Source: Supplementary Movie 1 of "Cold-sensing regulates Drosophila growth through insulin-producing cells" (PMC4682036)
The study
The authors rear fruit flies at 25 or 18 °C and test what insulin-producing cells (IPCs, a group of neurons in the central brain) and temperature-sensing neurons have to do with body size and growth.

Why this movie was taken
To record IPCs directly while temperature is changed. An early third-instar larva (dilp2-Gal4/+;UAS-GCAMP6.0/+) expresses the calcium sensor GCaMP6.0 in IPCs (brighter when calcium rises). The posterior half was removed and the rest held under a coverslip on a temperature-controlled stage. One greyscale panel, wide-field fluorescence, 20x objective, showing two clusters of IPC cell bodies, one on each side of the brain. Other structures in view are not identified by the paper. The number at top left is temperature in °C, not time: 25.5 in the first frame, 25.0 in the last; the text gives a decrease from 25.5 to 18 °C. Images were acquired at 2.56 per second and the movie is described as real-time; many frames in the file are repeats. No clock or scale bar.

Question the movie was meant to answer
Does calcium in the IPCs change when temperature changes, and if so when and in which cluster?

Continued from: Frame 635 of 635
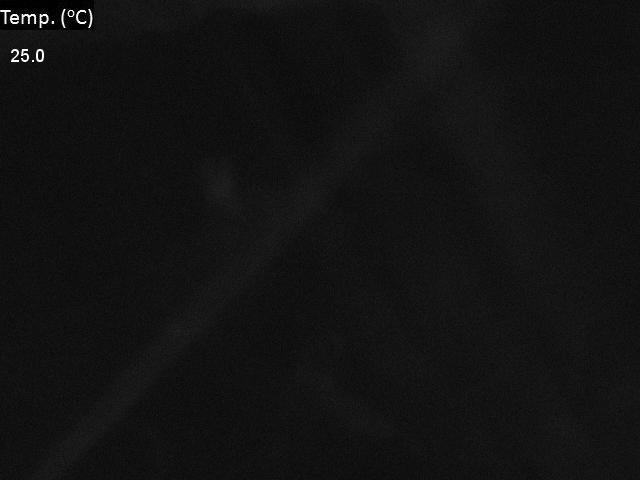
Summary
Insulin-producing cells (IPCs) are neurosecretory neurons. From other work, their activity opens calcium channels, and the calcium triggers release of insulin-like peptides that promote growth. GCaMP in their cell bodies reports calcium, not release. Without a clock, I time events by frame and by the temperature reading, which refreshes only at intervals. At 25.5–25.4 °C (frames 1–157) neither group rose and both lost about half their signal. By frame 191 (21.9 °C) both had brightened, though small specks brightened too. Between frames 191 and 249, the compact group rose steeply while the reading was still 21.9 °C and peaked at 21.7 °C (about frame 206), near five times its level before cooling. The elongated group followed about 20–25 frames later, peaking at 21.4 °C at about 1.8 times. Both then ran down: the elongated group was back to its level before cooling by frame 329, while the compact group stayed above its own through much of the cold. A whole-field brightness step at frame 331 is not biological. Neither group rose in continued cold or on rewarming to 25.0 °C (frames 549–635). Cool-sensing neurons probably excite the IPCs; a review describes cold-sensing neurons that synapse on them (PMC7599194). Direct cold sensitivity is not excluded here. Adaptation, calcium clearance, defocus and bleaching could all contribute to the run-down.

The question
Largely yes for cooling. Calcium very probably rises in the compact group, starting at a reading of 21.9 °C and peaking at 21.7 °C (between frames 191 and 249), while nearby specks barely change. The elongated group probably responds later and more weakly, from late in the 21.7 °C reading to a peak at 21.4 °C, but it only regains its frame 1 brightness and a speck beside it brightened as well. No further rise was visible during slower cooling to 19.3–19.2 °C (frames 329–549) or rewarming (frames 549–635). Those negatives are weak because the signal had declined, but in a companion recording of another larva, bright IPCs warmed from 25.0 to 30.5 °C also showed no rise. One larva and one cooling cycle, without a calcium-insensitive reference, cannot establish a threshold, repeatability or the sensory route.

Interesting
1. The calcium rise came around the steepest temperature fall and ran down while cold continued, so IPCs may follow cooling rate more than absolute cold. The compact group kept a shrinking excess in the cold and lost it faster on warming, so some sustained drive is possible. My confidence is low to moderate, because focus and perhaps bleaching also lowered the signal. Repeated ramps and steps at different rates, with a calcium-insensitive red protein in the same cells and focus correction, would test this.

2. The compact group rose before the elongated one, so each hemisphere's IPCs may be recruited separately. In the companion movie where 11216-Gal4 neurons were driven by light, the two IPC groups also rose at different times, so uneven cooling is not needed to produce a stagger. Depth or sensor expression could still shape it here. I am fairly sure of the order, but unsure of its cause. Volumetric imaging in many larvae, with sensory input silenced on one side, would help.

3. The brain repeatedly jerked back against its slow drift and often sprang back afterwards, even at 19.3 °C, without an immediate IPC calcium burst. Surviving muscle or gut may be contracting while IPCs ignore the movement. Confidence is low to moderate, since slippage is possible. Muscle imaging, muscle paralysis and controlled displacement would separate these.

